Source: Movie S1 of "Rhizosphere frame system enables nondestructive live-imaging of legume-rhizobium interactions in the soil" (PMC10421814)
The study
The authors make strains of the soybean symbiont Bradyrhizobium diazoefficiens USDA 110 that constantly express fluorescent proteins, and build a thin container of transparent acrylic plates (RhizoFrame) in which roots grow along the plate in soil or vermiculite. They use it to image roots and rhizobia with a fluorescence stereomicroscope without digging the roots out.

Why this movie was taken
It is a time-lapse of root nodule symbiosis in soybean (cv. Fukuyutaka), inoculated with the single strain expressing DsRed. Two-day-old seedlings were moved into a frame where rhizobia had been left to settle for 3 days. Red marks the rhizobia; the root and its surroundings appear in greyscale. It is a single view through the acrylic plate, from 5 to 10 days after inoculation, stated as 31 images, one every 4 h. No clock is printed. Scale bar 1000 µm (1 mm).

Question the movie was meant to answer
Where are the rhizobia on and in the root over these days, and does the root change in form at those places, and if so when?

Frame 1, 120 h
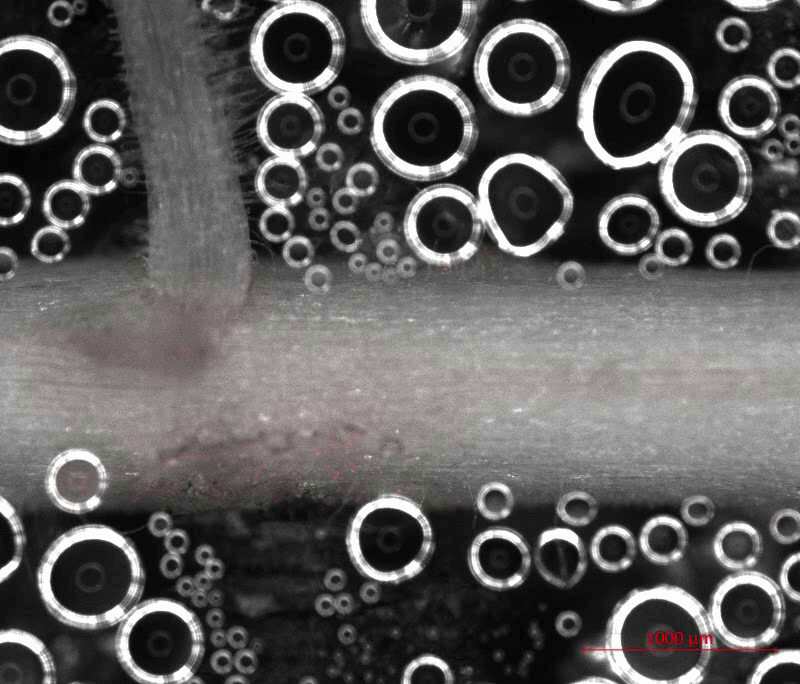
The system is a soybean root and its nitrogen-fixing partner, *Bradyrhizobium diazoefficiens*, here carrying constitutive DsRed, so signal reports where bacteria are, not whether they are fixing nitrogen. From other work, root flavonoids induce the bacteria to make Nod factors; root hairs curl around attached cells, and infection threads carry them inward. Meanwhile cortical cells divide beneath, building a primordium that becomes a round, determinate nodule whose infected cells house bacteroids, trading ammonium for plant carbon. The movie tests whether bacterial accumulation coincides with a change in root form, and when.

At 5 days, a mature root about 1.2 mm thick crosses the view, bearing a younger lateral root still densely clothed in hairs. The surrounding rings are probably condensation droplets on the plate. Rhizobia are sparse: small DsRed specks cluster on the parent root's flank, across from the lateral root, where the surface looks uneven. They could be surface colonies or early infections; single infection threads are not resolved. A dull, diffuse patch at the lateral root's base is ambiguous, perhaps bacteria, shading or tissue autofluorescence. Farther along, the root is smooth, without distinct DsRed foci. No clear nodule bulges out yet, though cortical divisions could already be under way unseen.

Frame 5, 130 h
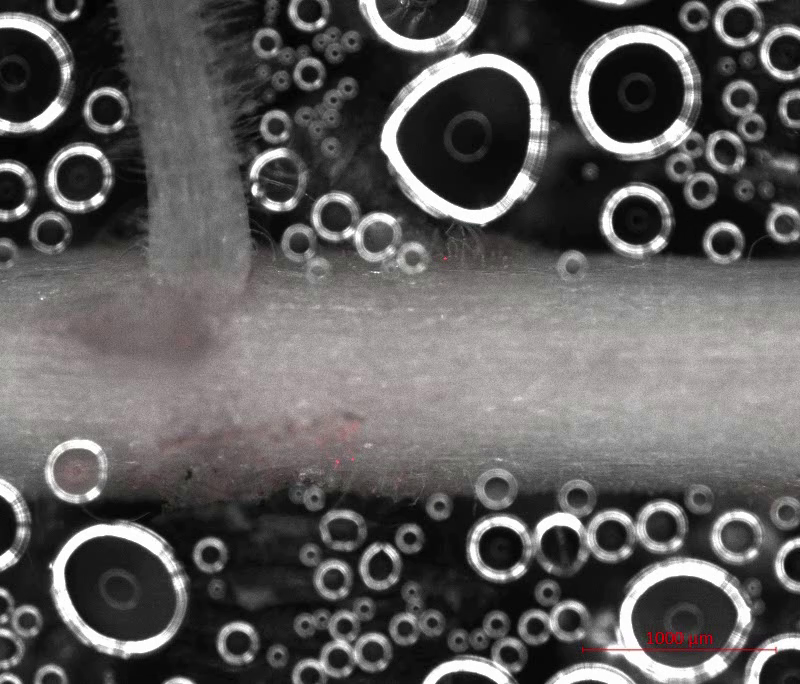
The parent root is beginning to swell on the flank opposite the lateral root, beside the rhizobial foci, probably because cortical cells are dividing and expanding beneath the rough patch. Since 120 h the edge of this patch has moved outward by about 0.03 mm, so it now projects roughly 0.08 mm beyond the line of the root over about 0.5 mm. The smooth root edge next to it stays in place, while soil just ahead of the patch is displaced outward by a similar amount, so movement of the whole root does not explain it. The change is close to the measurement limit. The DsRed foci keep their positions and brighten at most slightly, and rhizobia alone would not deform the surface.

On the lateral-root side, more than 1 mm along from the lateral root, retreating droplets expose a low rise, roughly 0.1 mm high, bearing root hairs and a compact DsRed focus. Faint specks were already there at 120 h. It could be a tuft of colonised hairs, surface colonies or an early nodule; a single exposure does not show it growing. The dull patch at the lateral root's base is unchanged.

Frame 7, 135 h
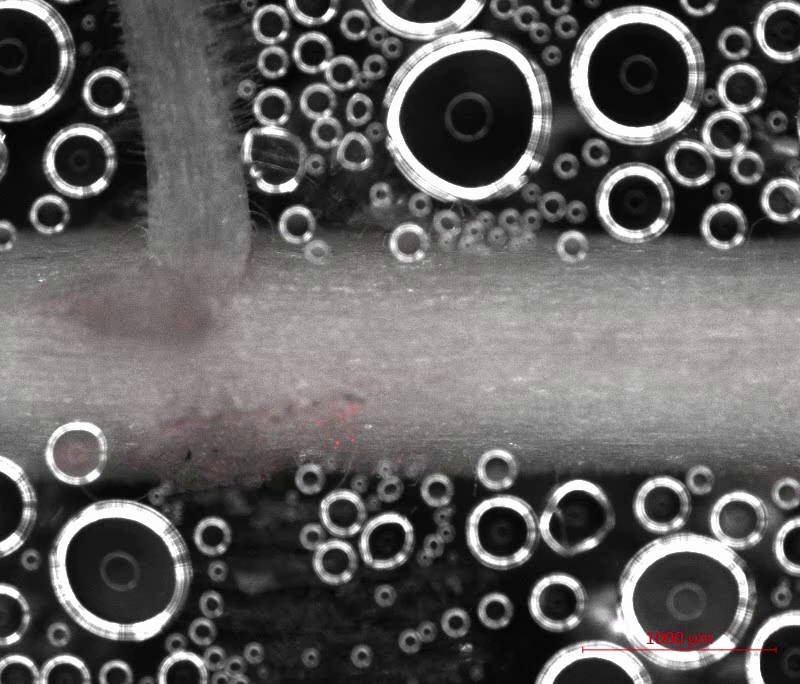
The root keeps bulging slowly on the flank opposite the lateral root, consistent with continuing cortical cell division and enlargement. Its edge there advances by about 0.02 mm and now projects close to 0.1 mm, while the neighbouring root edge stays put and soil just ahead of the bulge is displaced outward again. One step this small would be doubtful alone, but it continues the movement seen since 120 h.

The rhizobial foci beside the bulge hold their position within the same small patch of root, about 0.2 mm across, without a measurable rise in DsRed. Outgrowth is therefore proceeding without a visible gain in bacteria at the surface. The signal has not spread along the root, which fits colonisation of a few susceptible places rather than the whole surface.

The low rise on the other side cannot be followed now, because fresh condensation covers its edge. The loss of its DsRed focus from view is therefore not evidence that bacteria left or died. The parent root has moved about 0.1 mm sideways as a whole, which is not local growth.

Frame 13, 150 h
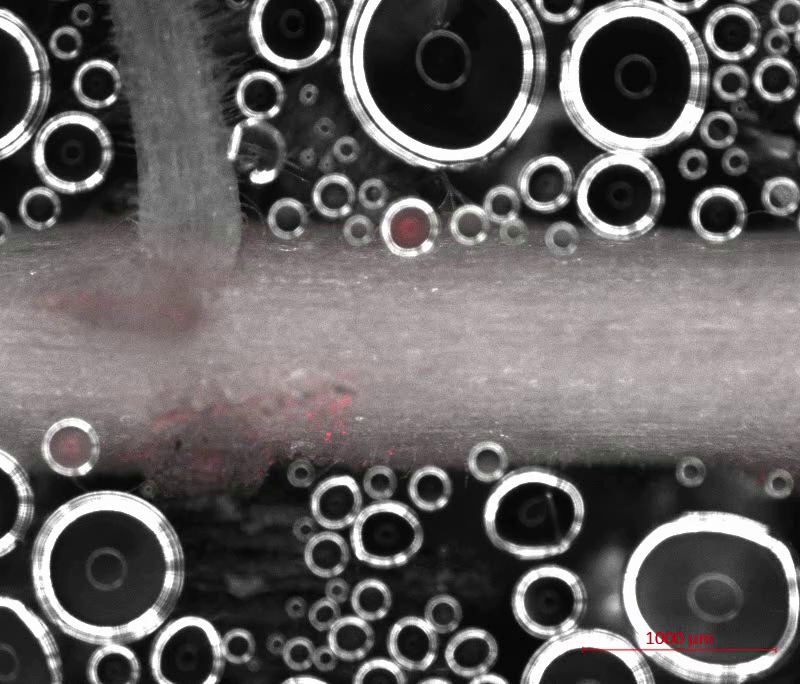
The root is now clearly changing form on the flank opposite the lateral root, where a rounded bulge keeps growing, probably through cortical cell division and enlargement. Since 135 h its edge has advanced by about 0.06 mm, at a steady rate, and it projects roughly 0.15 mm over about 0.6 mm of root. The neighbouring root edge holds still and the soil in front is pushed outward, so the outgrowth is local. This makes the site the best nodule candidate.

Rhizobia also become more visible from about 140 h. The original foci gain more DsRed than bare root does, and a faint central tint appears in the bulge, but the whole root has become slightly redder, so part of the broad rise is not local bacteria. The patch at the lateral root's base gains faint DsRed at one end, so bacteria probably contribute to it.

On the other side, droplets still lie over the low rise seen at 130 h, so its growth cannot be judged. A droplet touching that edge gains diffuse DsRed by 145 h: rhizobia may be multiplying in the water, or the droplet may be gathering signal from bacteria beneath.

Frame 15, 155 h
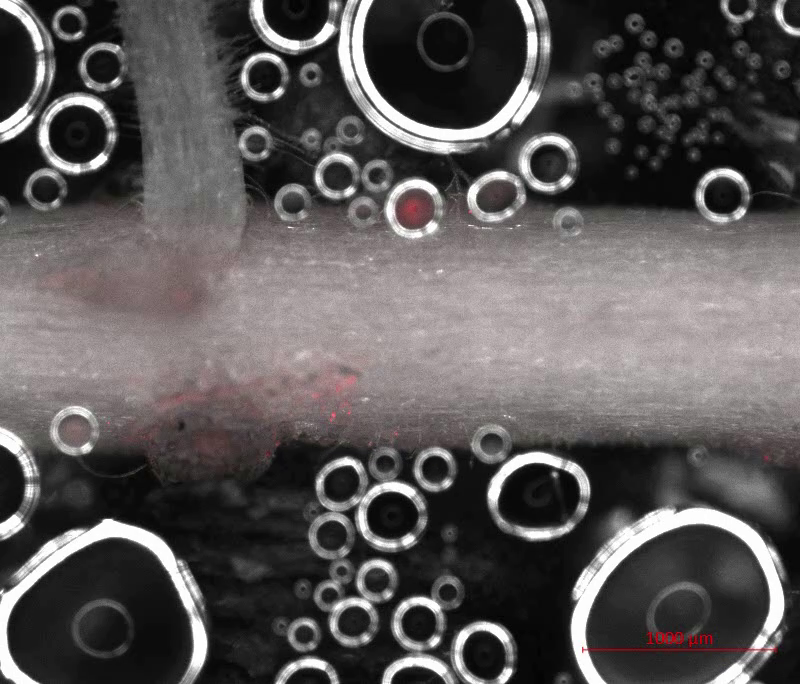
The soybean root keeps pushing out its rounded bulge on the flank opposite the lateral root, which strengthens the case that a nodule is emerging there. The tissue is about 0.65 mm wide and projects nearly 0.2 mm beyond the root's edge, about 0.02 mm more than at 150 h, with a distinct step where it meets the smooth flank. This advance matches the slow, steady pace since 130 h. Dividing and enlarging cortical cells probably drive it, although a lateral root breaking through remains possible.

DsRed stays diffuse and weak in the bulge, slightly stronger toward its centre, while the brighter foci persist beside it, on the root's own surface. Bacteria inside may be dimmed by overlying tissue, or few cells may be colonised yet.

On the lateral-root side, the DsRed-bearing droplet brightens, its enlarged neighbour gains a faint tint, and a small focus shows between them. Rhizobia at the root edge are therefore a likely source. The neighbouring droplet still covers much of the low rise there, so its outline cannot be judged.

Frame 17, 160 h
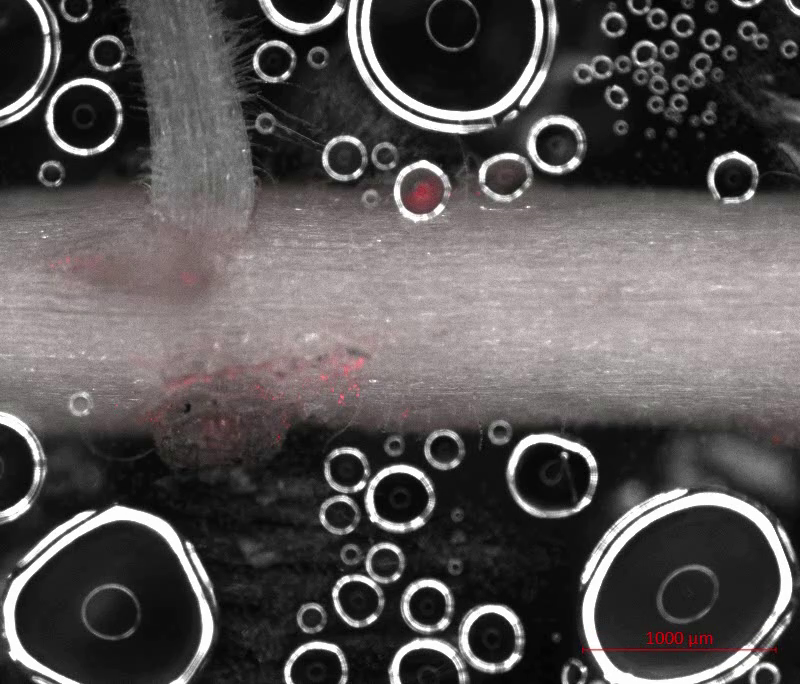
The emerging nodule candidate continues its slow, steady outgrowth and now looks like a dome. Its rounded outline is clearer and about 0.7 mm wide, and its edge has advanced by a further 0.02 mm, relative to the root's own texture, to project about 0.2 mm. That step is small but matches the pace of the preceding day. The smooth, broad dome fits cortical cells dividing and expanding on several sides better than a lateral root, which would usually narrow to a tip.

DsRed now resolves into points on or within the dome and along its boundary with the root, while the older foci beside it look crisper. Root texture sharpens too, so better focus explains at least part of this, and bacterial growth cannot be measured here.

The patch at the lateral root's base shows discrete DsRed spots at both ends, strengthening the case for rhizobia there, perhaps in tissue disrupted by the lateral root's emergence. It does not clearly bulge. A small focus nearly 3 mm along the nodule-bearing flank also persists. The root edge slopes gently outward there, but its outline does not change over this interval, so these bacteria are not accompanied by measurable outgrowth.

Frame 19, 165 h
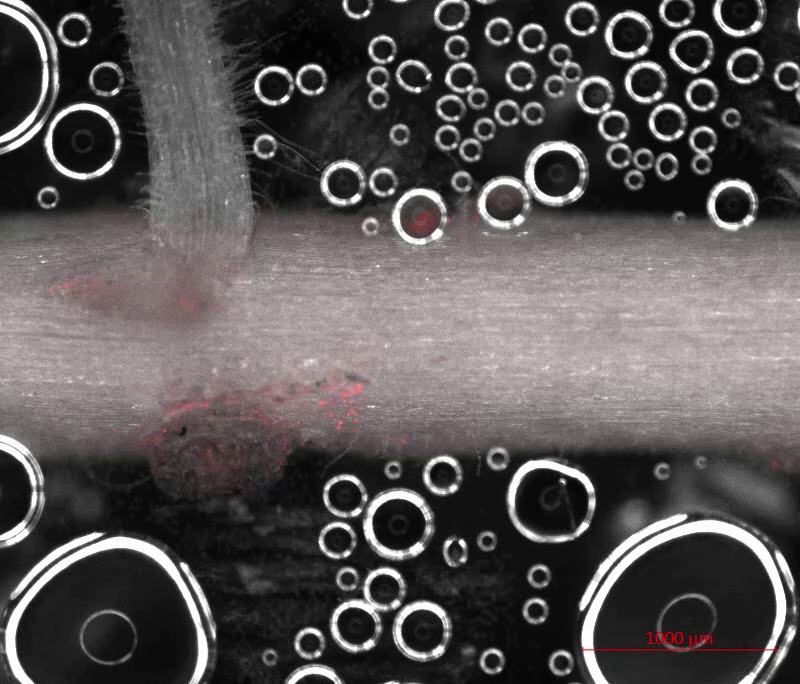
The nodule candidate continues its slow outgrowth, probably through cortical cell division and enlargement. After subtracting the shared shift of root and surroundings, its outer edge lies only about 0.03 mm farther out, so it projects roughly 0.23 mm. That is near the measurement limit, but it continues the earlier trend. The dome stays broad and rounded with no tip emerging, which still favours a nodule over a lateral root.

DsRed within the dome is a weak, diffuse central patch, while sharper foci remain around its boundary and on the neighbouring root surface. Rhizobia may lie deeper in the dome, but superficial colonies or blur could look the same, and the signal cannot show whether they have become bacteroids.

At the lateral root's base, rhizobial signal persists at both ends of the patch without a bulge. On that same flank, small DsRed foci are visible between the two tinted droplets, supporting bacteria at the root edge as their source; the brighter droplet does not intensify further, so continued multiplication there is not shown.

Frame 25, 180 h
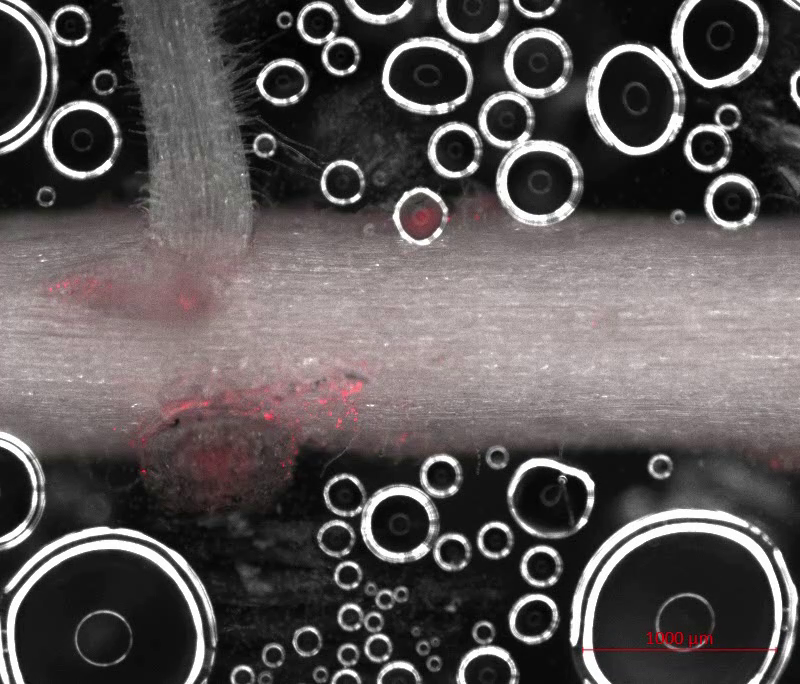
The outgrowth keeps enlarging and gains internal organisation, so a nodule is much the likeliest reading. It widens to nearly 0.8 mm and its outer edge advances by about 0.07 mm, to project roughly 0.3 mm, while the neighbouring root edge hardly moves. The pace, about 0.02-0.025 mm every 5 h, is only slightly faster than before. Cell division and enlargement in the cortex probably drive this, and there is still no lateral-root tip.

DsRed strengthens in a compact central patch, proportionally more than in the surrounding root, leaving a weaker margin. Soybean nodules made with this bacterial strain have a large central infected zone inside surrounding cell layers (PMC11405202), so rhizobia are probably multiplying in that core, though bacteroid formation and nitrogen fixation remain untested. The foci along the root-side boundary brighten too, perhaps colonies where the swelling stretches the surface.

Rhizobial signal also rises modestly at the lateral root's base without a bulge. On that flank, droplet merging exposes diffuse DsRed on a low rise just beyond the root edge, supporting bacteria on hairs or surface tissue; the nature of the rise remains uncertain.

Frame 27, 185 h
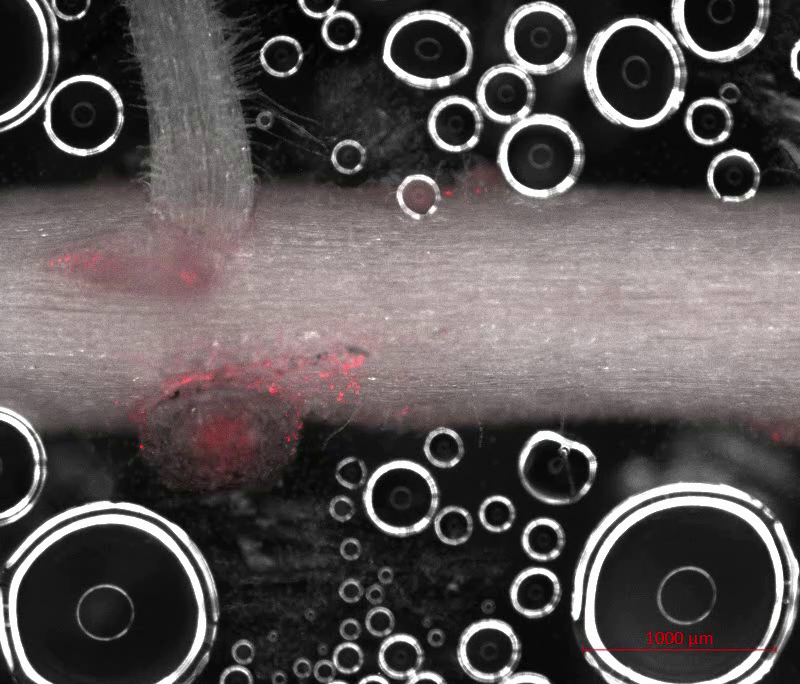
The nodule is still growing, and rhizobia are probably multiplying in its core. Once the shared shift of root and droplets is subtracted, its outer edge lies about 0.02-0.03 mm farther out, so it projects roughly 0.33 mm and is just over 0.8 mm wide. DsRed in the central patch rises by more than half, while the older foci and bare root each redden by less than a fifth, so focus or exposure alone is an unlikely cause. The weaker rim persists, as expected if uninfected cortex surrounds an infected zone, though bacteroids cannot be distinguished.

At the lateral root's base, DsRed persists at both ends of the patch; its slight rise matches that of bare root, so local multiplication is not shown, and there is still no bulge. On that flank, the tinted droplet shrinks and dims while foci beside it persist, which favours the droplet having gathered light from root-edge bacteria over growth in its water.

Far along the nodule-bearing flank, the root edge around the DsRed focus remains slightly full but does not grow; the site is cut off by the field's edge.

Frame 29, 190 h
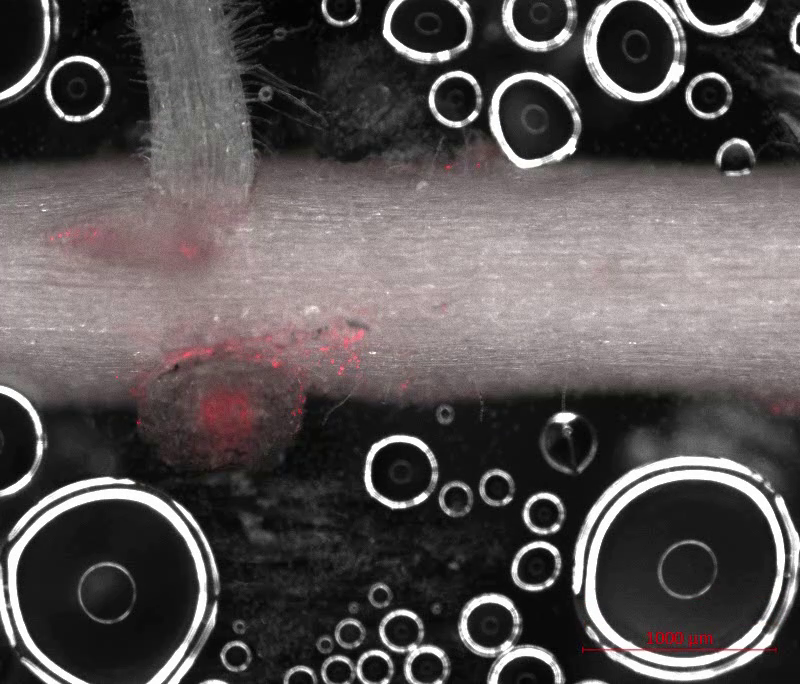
The nodule keeps enlarging while its core fills with more rhizobia. It widens by about 0.04 mm to roughly 0.87 mm, and once the shared shift of root and droplets is subtracted, its outer edge has advanced about 0.03 mm. Soil just ahead of it is displaced outward, while soil farther along the same flank stays in place, so the organ is probably pushing its way through. DsRed has become stronger and better defined in a central patch roughly 0.25-0.3 mm across, even though the older foci and bare root are slightly dimmer than at 185 h. That contrast argues against a general change in exposure and favours bacteria multiplying inside cortical cells, probably as infected cells divide and fill. The weaker rim persists.

On the lateral-root side, the tinted droplet has gone and leaves no DsRed residue, while the small foci beside it remain. This further supports the droplet having gathered light from bacteria at the root edge. The low, faintly labelled rise farther along keeps its outline.

Rhizobia at the lateral root's base hold steady without outgrowth. The distant flank site keeps its focus and slight fullness, with no measurable growth.

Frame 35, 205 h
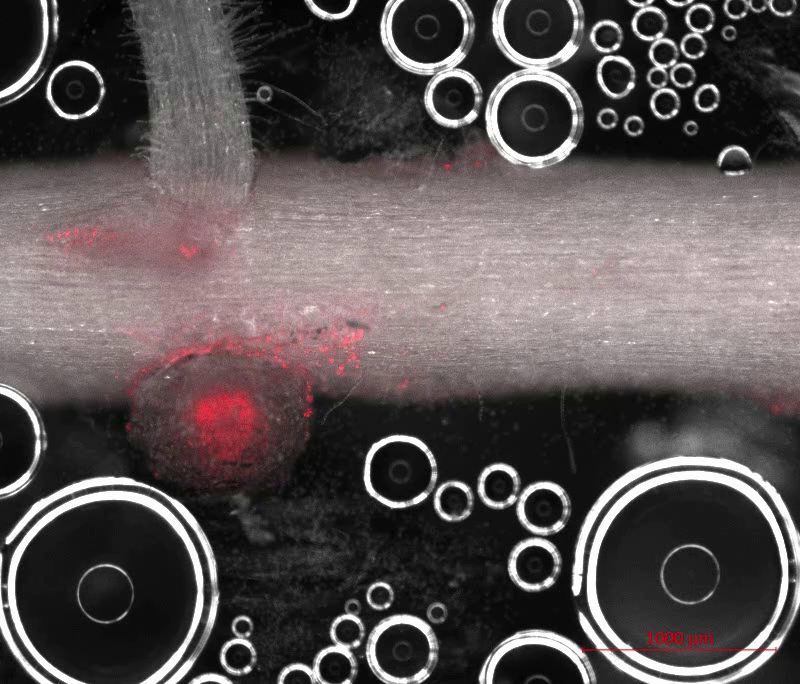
The nodule's infected core fills with rhizobia while the whole organ expands, slightly faster than before. From 190 to 205 h the nodule widens from about 0.87 to 0.94 mm and its outer edge advances by roughly 0.1 mm, in similar steps throughout, while the root edge beside it stays put. DsRed in the core roughly doubles over the same interval, also step by step, and the bright core broadens by nearly a fifth. Filling and growth therefore proceed together, with no visible lag between them.

The core brightens far more than the foci on the neighbouring root, so bacterial multiplication inside enlarging host cells is the likely cause. In other soybean nodules, infected cells become packed with symbiosomes (PMC11405202), and their swelling could help drive this growth. Foci at the nodule's rim move outward with its edge, suggesting colonies attached to the stretching surface. The surrounding tissue stays weakly labelled.

Rhizobia at the lateral root's base and along the opposite edge persist without a clear new bulge, so measurable outgrowth remains confined to one main site.

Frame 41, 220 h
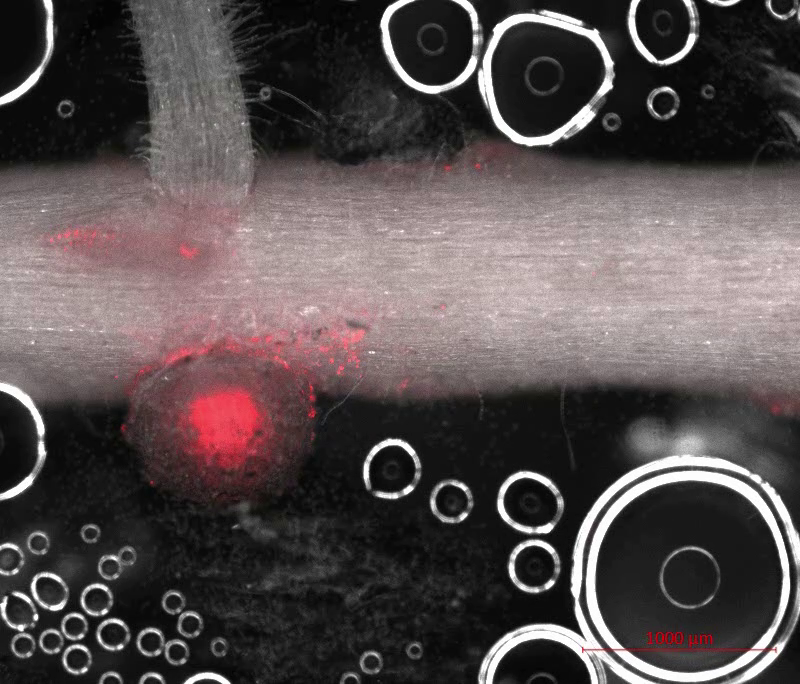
Rhizobia keep filling the nodule's core, and the infected zone now grows proportionally faster than the organ around it. The strongly labelled core widens from about 0.33 to 0.42 mm, while the nodule goes from about 0.94 to 0.99 mm and its outer edge advances only about 0.05 mm. DsRed climbs most clearly between 210 and 215 h, while foci on the neighbouring root hardly change, so exposure is an unlikely cause. Infected cells are probably swelling as bacteria multiply inside them, perhaps with newly colonised cells joining at the core's edge. The halo beyond it could be sparser infection or light scattered by tissue. Rim foci keep moving outward with the expanding surface.

On the lateral-root side, a receding droplet exposes more of the low, hazy DsRed-bearing rise. It is still roughly 0.1 mm high, as at 130 h, and its outline does not grow over this interval. That favours colonised hairs or surface tissue over a developing nodule, though an arrested primordium cannot be excluded. Rhizobia at the lateral root's base persist without outgrowth.

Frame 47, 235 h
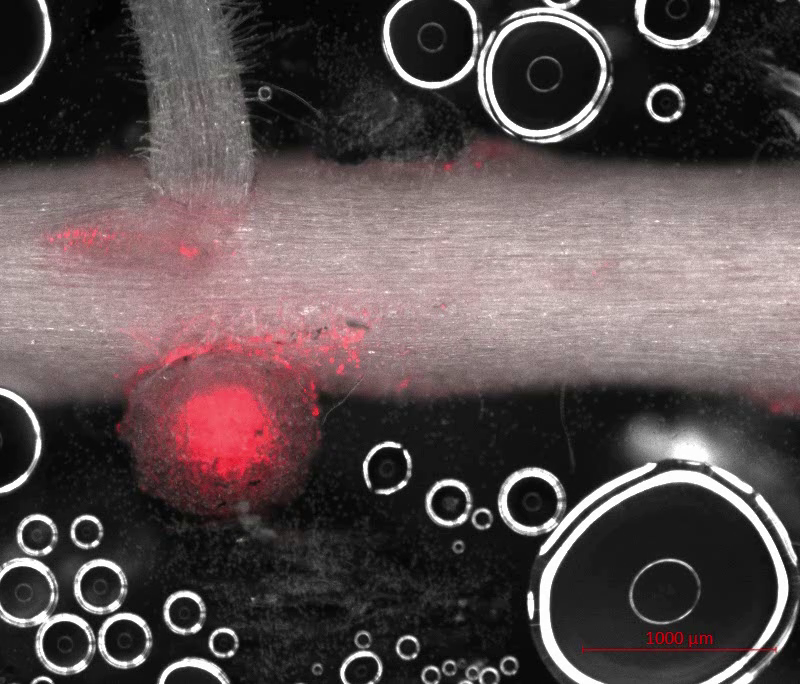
The nodule keeps growing steadily while its infected zone probably takes up more of the organ. The nodule widens from about 0.98 to 1.04 mm and its outer edge advances roughly 0.06 mm while the adjoining root edge holds still. The strongly labelled core appears to widen from about 0.42 to 0.50 mm and its halo strengthens toward the outer side, so cells at the core's edge may be filling with rhizobia. That part is less secure than before: between 225 and 235 h, DsRed signal rises by about a third on bare root and by a similar factor at the older foci, which suggests stronger exposure or spreading glare, and the core's centre is near saturation. A weaker rim remains, consistent with uninfected cortex. In other soybean nodules formed with this species, nitrogen fixation is greatest near 21 days (PMC4926349), far later than this, and constitutive DsRed cannot show whether it has begun.

Elsewhere, rhizobia at the lateral root's base persist without outgrowth. The hazy rise on that flank barely changes, so a second nodule there gains no support. The stronger DsRed at the distant flank site is within the general rise, so local multiplication is not shown, and there is no measurable bulge.

